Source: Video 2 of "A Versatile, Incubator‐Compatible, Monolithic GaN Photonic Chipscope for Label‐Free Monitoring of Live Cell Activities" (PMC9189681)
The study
The authors build a small device that fits inside a cell incubator. A GaN chip senses refractive index changes at its sapphire surface as a photocurrent, while a mini differential interference contrast (DIC) microscope images the live cells on the same chip. They test it on several cell types and treatments.

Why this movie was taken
It is the control for the cell adhesion experiment. NIH 3T3 mouse fibroblasts in suspension are added to a chip whose surface was coated with antifouling polymers, meant to make it non-adhesive; a companion movie uses an adhesive surface. Single grey panel, label-free DIC with green light (520 nm), 40x objective, 37 °C; no fluorescent marker. Printed labels give time blocks, from "0-2 hour" in the first frame to "6-8 hour" in the last. The exact frame interval is not stated, and no scale bar is visible in the first and last frames. The match to this movie rests on the caption number and the time labels.

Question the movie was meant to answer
How do the position, shape and contacts of the cells change, if at all, over about 8 h on the coated surface?

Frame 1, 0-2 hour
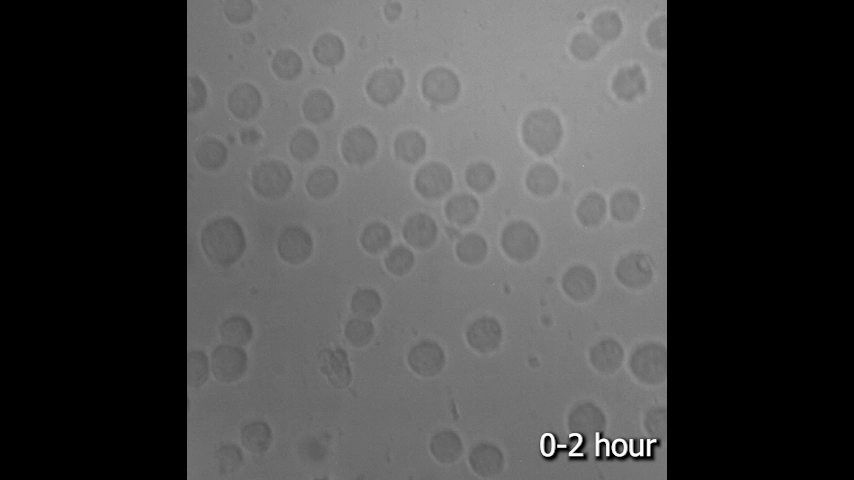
NIH 3T3 fibroblasts depend on anchorage: on ordinary culture surfaces, their integrins bind adsorbed matrix proteins such as fibronectin and vitronectin, cluster, and couple to actin. Arp2/3-driven lamellipodia then push the edge outward while actomyosin pulls on maturing focal adhesions, typically flattening a round cell within an hour or two. Antifouling polymers generally hold a hydrated layer that resists protein adsorption, so integrins should find few ligands here. The movie tests whether the cells can still attach and spread over about 8 h, or whether without a foothold they stay round, drift, and meet only one another.

At this point the fibroblasts are in the suspended state. Nearly all are smooth-edged spheres, the shape that cortical tension imposes when no adhesion opposes it, and none shows a lamellipodium or a flattened margin. Their differing diameters probably reflect cell-cycle stage and, in part, focal height. Most sit singly, but several touch in pairs or small chains; one frame cannot tell cadherin-based adhesion from chance settling or recent division. A few cells look different: one has a lobed, bleb-like outline, and a crumpled, granular body beside a rounded pair is probably a damaged or dying cell. Small fragments between cells are likely debris from harvesting.

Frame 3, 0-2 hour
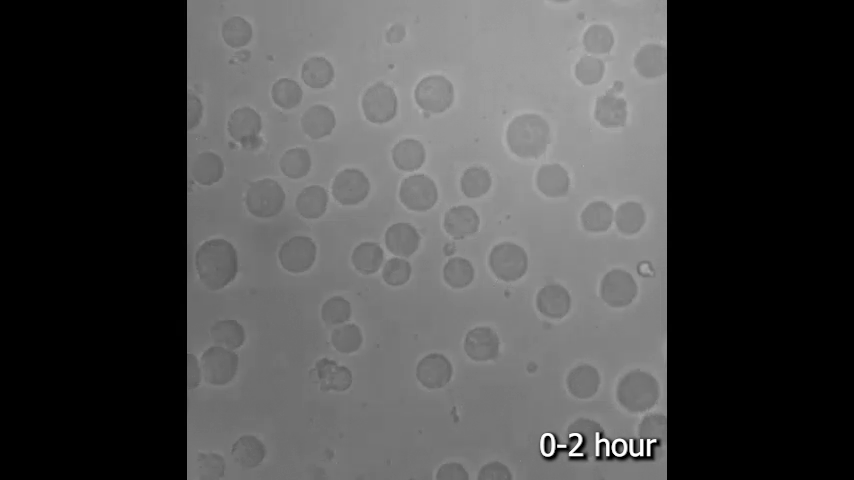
The fibroblasts have not gained a foothold on the coating: they stay round and slide across it. Most shift in roughly the same direction but by unequal amounts, from a fraction of a cell diameter to about one diameter. Several small fragments hardly move, so field drift cannot explain the motion. With no lamellipodia or traction-bearing edges visible, this is probably passive carriage by convection or a slight tilt, acting on cells with few engaged integrins.

Contacts are mixed. Near the centre, one cell leaves its neighbour and meets another, which suggests mere touching. Several pairs, however, move and turn as units, and a central trio stays together, as weak cell–cell adhesion would allow, though shared drift could do the same. A refractile particle overlapping one cell is left behind as that cell moves away.

The irregular cell becomes more angular and has small bodies beside it, while the granular body changes shape, both consistent with damage. Sharper margins elsewhere probably reflect focus, not spreading.

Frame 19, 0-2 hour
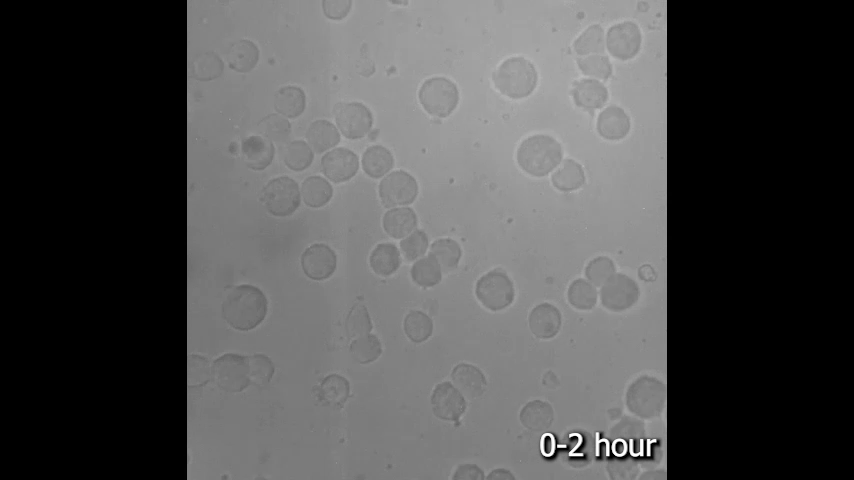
The suspended fibroblasts are now gathering into chains and clusters, since the coating lets them travel until they meet. A central chain links up step by step and persists, while at the right a large and a small cell join and a pair captures a third. The paths converge while a refractile particle stays put, so my earlier single shared drift was too simple; uneven flow, cell–cell adhesion or weak motility could contribute. Lasting contacts favour adhesion, perhaps cadherin-based, over chance touching. Joined cells still rearrange: near the centre one slides over its partner, emerging on the far side, as if neither is firmly anchored.

Most cells remain round, but one in the lower-left pair tapers to a point and holds that shape, and another at upper right turns angular. These may be early protrusions or patchy attachment, possibly at coating defects, or pulling by neighbours. The irregular cell rounds up and the granular body resolves into a round, ragged-edged cell, weakening the case for lethal damage.

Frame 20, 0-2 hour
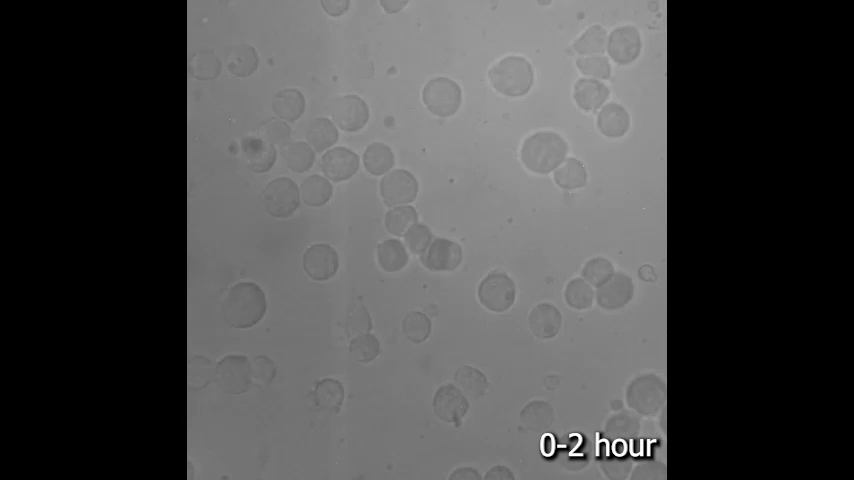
The chains now hold together while their members keep rearranging, so cell–cell contacts seem to outlast any grip on the coating. The central chain stays linked, yet its two end cells, side by side a moment ago, overlap again across roughly two-thirds of their width, and the doubled optical path darkens the overlap. One must be riding on the other, so at least one is largely off the surface. Passive rolling or weak contractile pulling through their contact could do this.

Groups move as units but in different directions: the right-hand trio slides one way, and the large–small pair above it goes the other. That further weakens a single shared drift. Most cells shift by less than a quarter of their diameter, which might reflect calmer medium or the drag of linked neighbours.

No cell spreads. The tapered and angular cells keep their shapes without extending, which fits local sticking or compression by neighbours better than advancing lamellipodia. The ragged cell has a smoother outline, though focus may contribute.

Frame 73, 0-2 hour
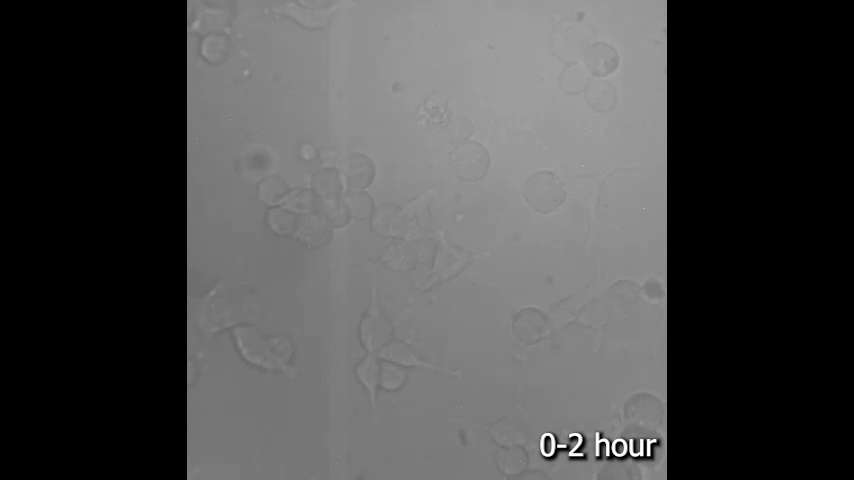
The fibroblasts are now attaching and spreading within the first two hours, which a truly non-adhesive coating should prevent. Spreading is staggered. The lone cell below the central chain and a small cell at lower left flatten first, nearly vanishing as they thin; the small partner of the large round cell and the single cell below the right-hand trio follow. The first of these then draws out one long arm, and the tapered cell grows thin processes, so it was probably beginning to spread, contrary to my last note. The large lone cell at lower left instead slides, still round, toward the edge of view, then gives way to a thin, textured sheet. Later the central chain and some of the trio become angular or sheet-like.

Such shapes imply integrin footholds, with actin pushing edges outward and actomyosin holding tension. Ligand could come from serum or cell-secreted fibronectin on an incomplete coating. On the adhesive companion surface, many cells flatten into broad sheets in the same time block, so the narrow arms here suggest fewer footholds.

The compact left-hand cluster and upper-right group stay mostly rounded, perhaps because neighbours limit access to the surface. Near top centre, one of two large round cells elongates, furrows and becomes two spheres about four-fifths as wide, together matching its volume: probably a division. The upper daughter, and briefly the other, then breaks into bleb-like bodies, suggesting vigorous blebbing or death.

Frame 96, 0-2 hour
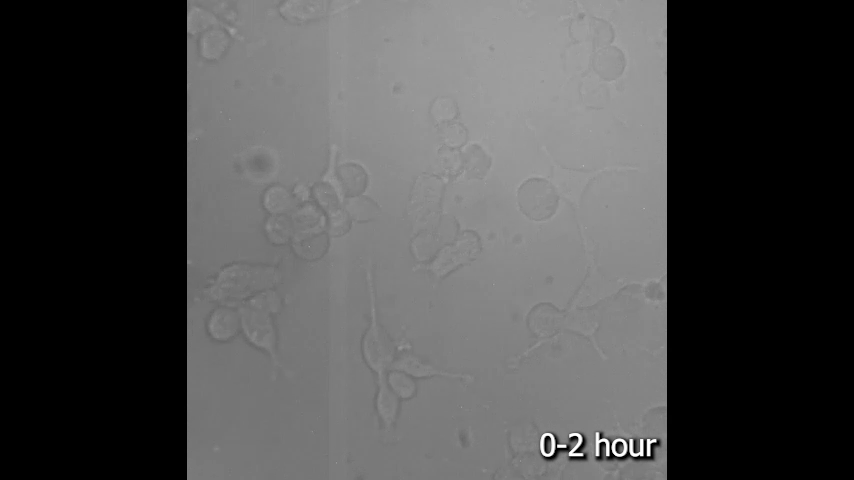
The fibroblasts are now polarising on the surface, replacing broad spreading with thin, arm-like processes. The upward arm of the lower-centre group lengthens steadily. In the left-hand cluster one cell pushes out a new process and a neighbour becomes pointed, so being in a cluster delays spreading without preventing it. On the right, the thin cell beside the large round one becomes three-armed with arc-shaped edges, and its lower arm reaches the group below. Concave edges between held tips suggest actomyosin tension between a few adhesions.

The grip is unstable: the central angular cell loses its pointed arm late on and becomes blocky, and the flattened left-hand cell thickens as a round cell arrives from the field edge and joins its group. Sparse ligand could explain this, though such cycling is also normal in fibroblasts.

The fragmenting daughter cell gradually becomes smooth and round again, so it was blebbing reversibly, not dying. Below it, the second large round cell stretches and then splits into two bodies, each about four-fifths as wide and together close to its volume. That is probably a second division; a neighbour hidden under it would not stretch the cell first.

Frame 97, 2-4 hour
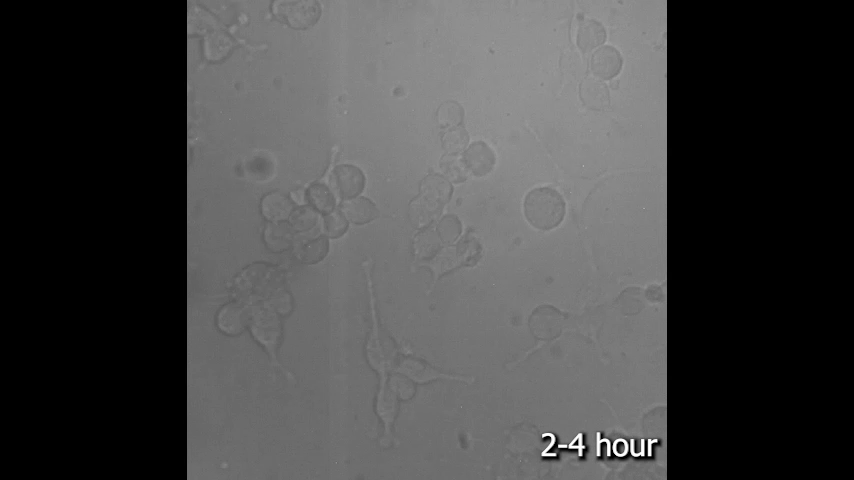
The fibroblasts are sorting into two states: some hold their extended shape while others round up, so attachment is still patchy as the 2-4 h block begins. The lower-centre group keeps its long arms, and its downward arm now ends in a small forked foot, consistent with tips anchored by adhesions under actomyosin tension. The top-left cell also extends a process.

Elsewhere, tension seems to be beating adhesion. In the central chain, the sheet-like cell becomes two rounded lobes, and the blocky cell resolves into a compact granular body beside a thin, pointed sheet. The flattened left-hand cell becomes lumpy, perhaps blebbing, and the cell at the top edge loses its process. The left-hand cluster stays together, with most members round.

The three-armed cell and the spread cell below it fade, yet their arcs and some arm tips remain in place. Further thinning or a focus shift explains this better than full retraction. The large round neighbour still does not spread.

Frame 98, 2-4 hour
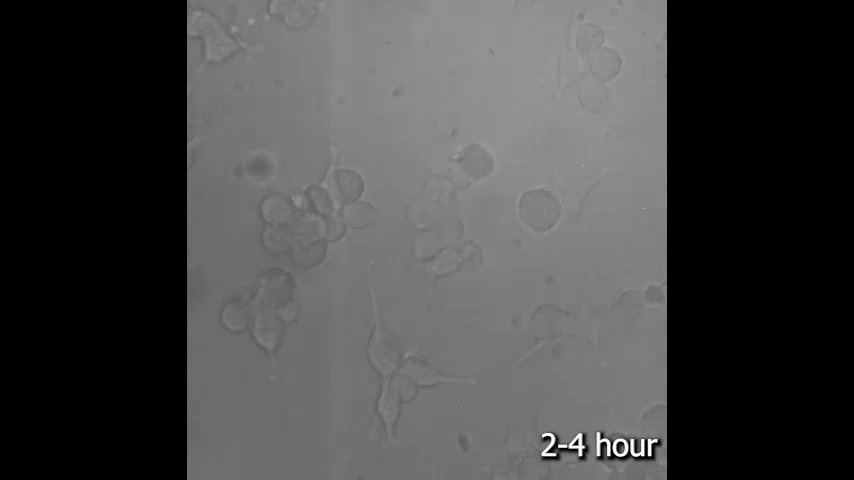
Contraction and bleb recovery dominate at the lower left, so some of the fibroblasts' footholds still look reversible. The lumpy cell becomes a smoother, compact dome, which supports blebbing: cortical actin and myosin normally rebuild beneath blebs and pull them in. Its neighbour's tail shortens and swings inward, as if its tip released or slipped under actomyosin tension.

Other losses are less secure. The lower-centre group's upward arm fades along its outer part, yet its tip stays where it was, whereas retraction would carry the tip inward. The central chain's upper two cells, the pointed sheet's downward tip and many right-hand cells dim in the same step, so a small change of focus explains all of these better than departure or withdrawal. The group's sideward arm stays extended.

The left-hand cluster remains joined while its pointed member looks rounder and an inner cell broader, perhaps through rearrangement or overlap. The top-left cell becomes a sharply angular sheet, consistent with anchored corners. The large round cell still has not spread.

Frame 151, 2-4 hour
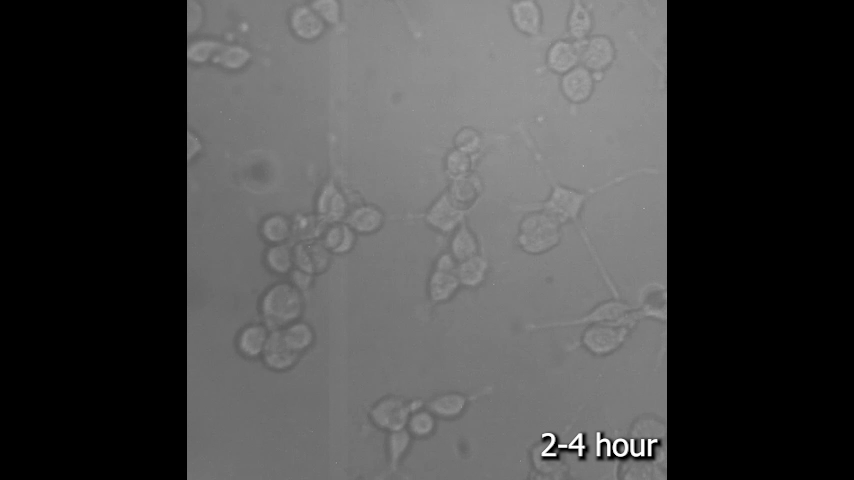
Contraction now outpaces spreading in several of the fibroblasts, while cell–cell contacts persist. In the lower-centre group, the body carrying the upward arm swells into a dome, then loses the arm quickly, and the whole group shifts away from the lost tip while a fixed particle stays put. That fits release of one anchor under actomyosin tension, with the remaining arms pulling. The lower-left cells also lose their processes and form a rounded cloverleaf, later meeting a cell protruding from the left-hand cluster. The top-left sheet narrows into two lobes.

The many-armed cell on the right is the exception: its body becomes compact while its long, thin arms stay extended, as if their tips still held. Its round neighbour turns lumpy against it. A thin process now also spans most of the gap between the left-hand cluster and the central chain.

The focal plane climbs away from the surface during this interval, which exaggerates the rounding and thickening elsewhere. The lost arm and the closing cloverleaf are changes of position as well as contrast, so they probably are real.

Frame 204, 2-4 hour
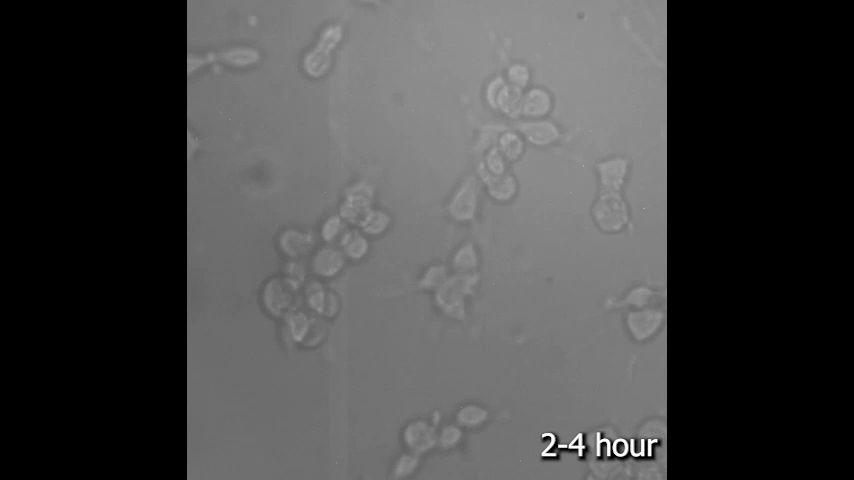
The fibroblasts are now condensing into larger aggregates, apparently because cell–cell contact and contraction outcompete their weak hold on the coating. The upper-right foursome travels about two cell diameters toward the upper members of the central chain, which come about one diameter to meet it, and the two groups touch by the end. A cell at the junction stretches out as they meet, perhaps pulled or beginning to spread. The lower-left cloverleaf likewise folds into the left-hand cluster, its cells piling over one another, which favours cohesion over surface contact.

Some anchors seem to fail. The many-armed cell loses its long arms, and its compact body moves off with its round neighbour while fixed spots stay put, consistent with tip detachment under actomyosin tension. The process bridging the left-hand cluster and central chain also fades, but focus stays high above the surface throughout, so thin strands and spread bases may simply be out of view.

Attachment has not vanished: the chain's angular cell stays behind as a triangle while its rounded partners move away, and the trio below becomes more jagged, pushing out a new point, so footholds still differ from cell to cell.

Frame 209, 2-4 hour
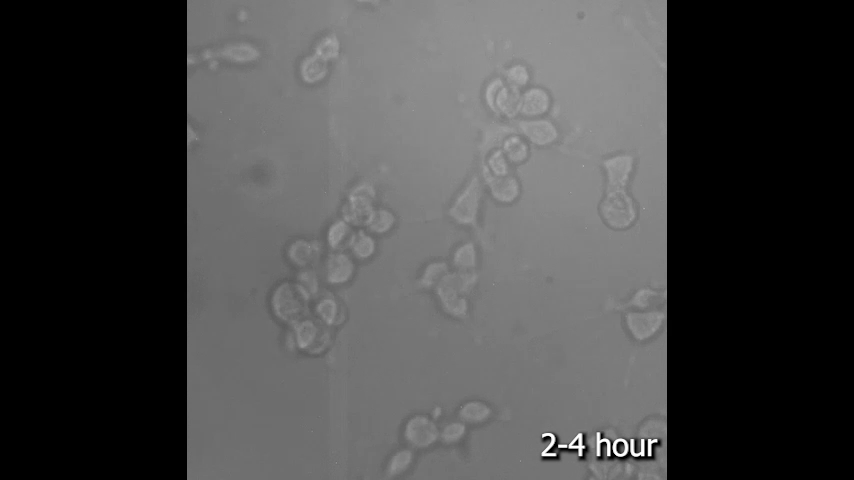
The fibroblasts are still moving as joined groups with a weak hold on the surface. The left-hand cluster slides as a body about a third of a cell diameter toward the central cells while the upper-right group and fixed specks stay put, and its members shift only slightly, as cohesive cells with few engaged adhesions would. A very faint strand again seems to run from it toward the triangular cell, so the bridge I reported fading may have persisted below focus; whether it pulls is a guess.

The trio is ambiguous. Its lower point draws out into a tail that reaches a spot on the surface and holds it for most of the interval; then the tail and the leftward process vanish together, leaving a rounded end. Tip release under actomyosin tension could do this, but the bodies shift by less than a tenth of a cell diameter, and with focus high above the surface both arms may only have dropped out of view. The triangular cell keeps its corners, so it probably remains anchored.

On the right, the lumpy cell smooths and the neck to its angular partner draws out, suggesting bleb recovery and tension across the contact. The top-left lobes, already two bodies, pull closer with a sharper cleft, as cell–cell contact would allow.

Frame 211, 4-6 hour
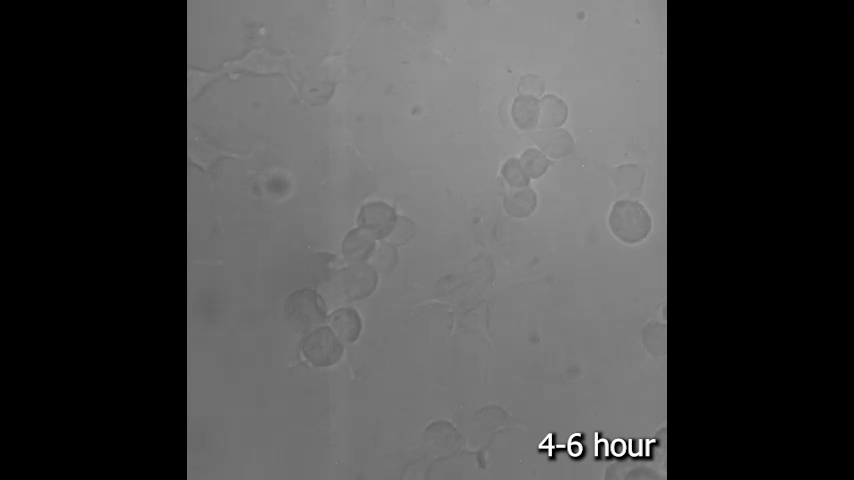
The fibroblasts keep their aggregates across the step into the 4-6 h block, and two states now stand out: rounded cells held in chains, and thin cells gripping the surface. The left-hand and upper-right groups keep much the same arrangement, supporting stable cell–cell adhesion.

The trio now appears as a faint, star-like sheet with fine arms, and the top-left cells as a web with concave edges, as anchored tips under actomyosin tension would produce. Fine spikes also emerge beneath the left-hand cluster, perhaps filopodia or retraction fibres. The triangular cell is barely traceable, so it may have thinned or left.

Contrast inverts abruptly as focus returns to the surface, so these basal structures probably predate this block, hidden below the earlier focal plane; little of the spreading can be claimed as new. Nearly all cells also shift together by about one cell diameter, which suggests field displacement, while one speck stays put, so some "fixed" markers lie in the optics rather than on the coating.

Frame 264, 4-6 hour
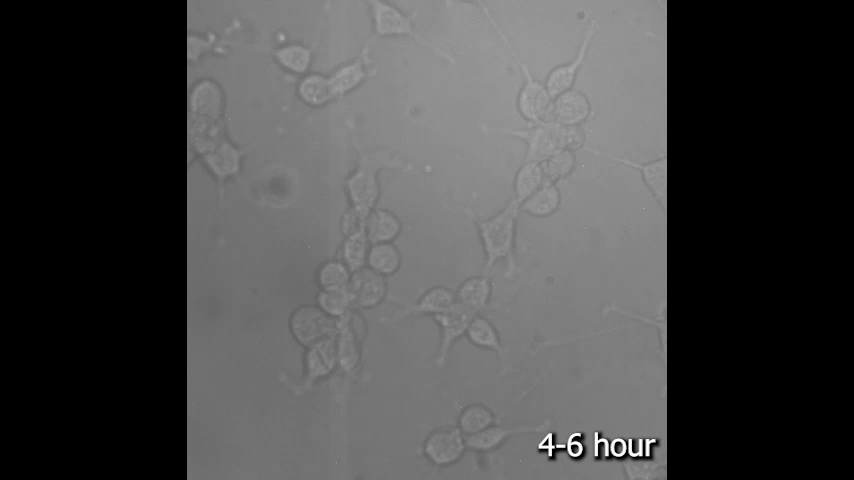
The fibroblasts are gripping the coating at the edges of their aggregates while staying joined inside, so adhesion is again visibly competing with clustering. In the upper-right group, one outer cell lengthens a tapering arm away from the cluster, and a neighbour's sideward arm also persists. At the top of the left-hand cluster, a flattened cell emerges from beneath a round one and narrows into a column behind its forward arm. This suggests actin-driven protrusion, then actomyosin pulling on anchored tips, drawing both groups out into strands.

Retraction continues too: the top-left spindle loses its long arm and becomes compact, leaving beaded remnants, possibly membrane left at failed adhesions. The large round cell moves out of view while its angular neighbour stays spread.

Focus now favours basal processes, so some probably existed earlier. A cornered cell between the upper-right group and the star-shaped group is probably the triangular cell, so it likely never left.

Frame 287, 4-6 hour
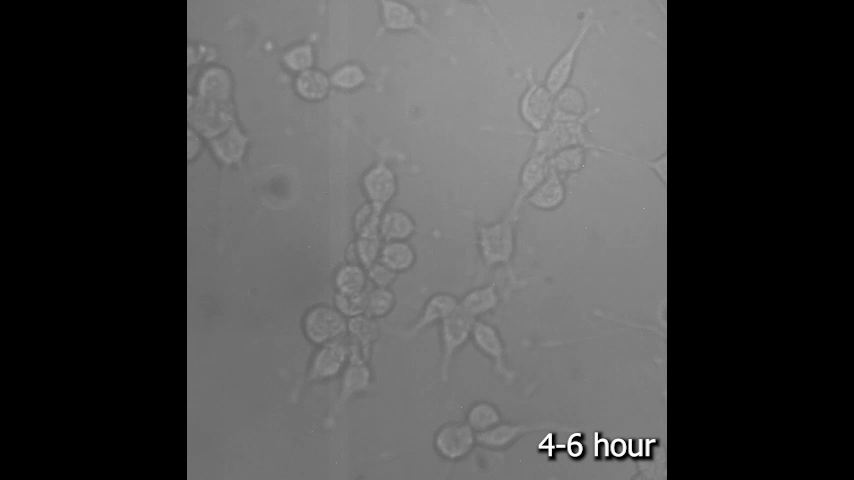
One fibroblast in the left-hand cluster divides while neighbours continue to spread and retract. A large round cell holds a narrow bar across its middle; the bar breaks up, the cell quickly elongates at roughly right angles to it, pinches, and is replaced by two smaller cells along the same axis. Mitotic rounding, a metaphase plate, anaphase elongation and actomyosin-ring cleavage explain that order far better than a hidden neighbour, though no DNA marker confirms the plate. In other fibroblasts kept off a surface, the furrow closes but final abscission stalls (PMC5823655), so the daughters here may still be joined.

At the cluster's lower end, a cell first extends a thin process over open surface, then its body slides out behind it. Tip adhesion followed by actomyosin pulling would do this, so clustering is not a trap.

Elsewhere anchors fail: the leading column at the cluster's top rounds up, leaving faint wisps ahead, and one upper-right cell reduces its long arm to a stub. Its neighbour instead draws into a slender spindle with a forked tip. The cornered cell becomes boxier but keeps its thin link to that group, suggesting surface and cell–cell tension still balance.

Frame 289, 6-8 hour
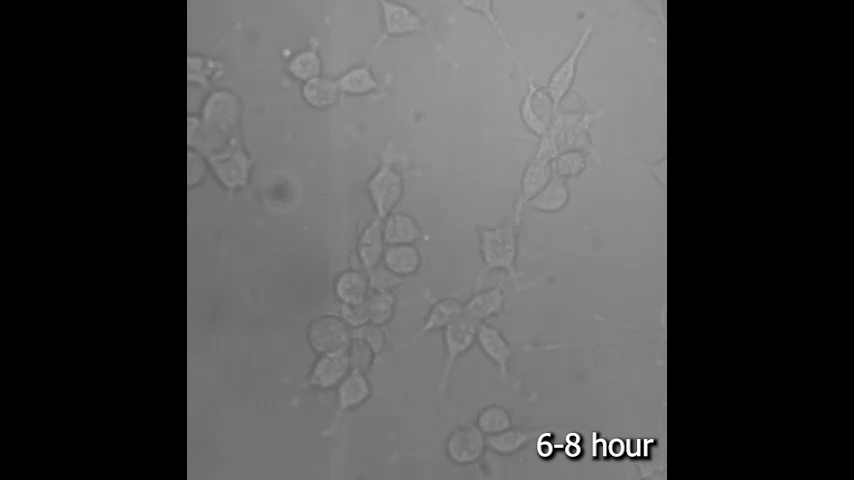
The fibroblasts enter the 6-8 h block still swapping surface anchors for links between cells. A cell entering at the top edge is joined by a long, taut process to the upper-right group, and its neighbour reaches toward the top-left trio. The cornered cell's lower processes now meet the star-shaped group, so it probably bridges two groups. Parts of these strands were faintly visible before, so focus adds some clarity. The upper-right group's link to the cell at the right edge, by contrast, disappears early.

Retraction remains local. One lower arm of the star-shaped group loses its foot, leaving a separate spot beyond its tip, as if actomyosin pulled the cell off an adhesion and left membrane behind. In the left-hand cluster, the top cell and the one below narrow into a tensed strand, while two round neighbours flatten against each other, suggesting adhesion across a broadening contact. A cell near its lower end looks round, perhaps having detached.

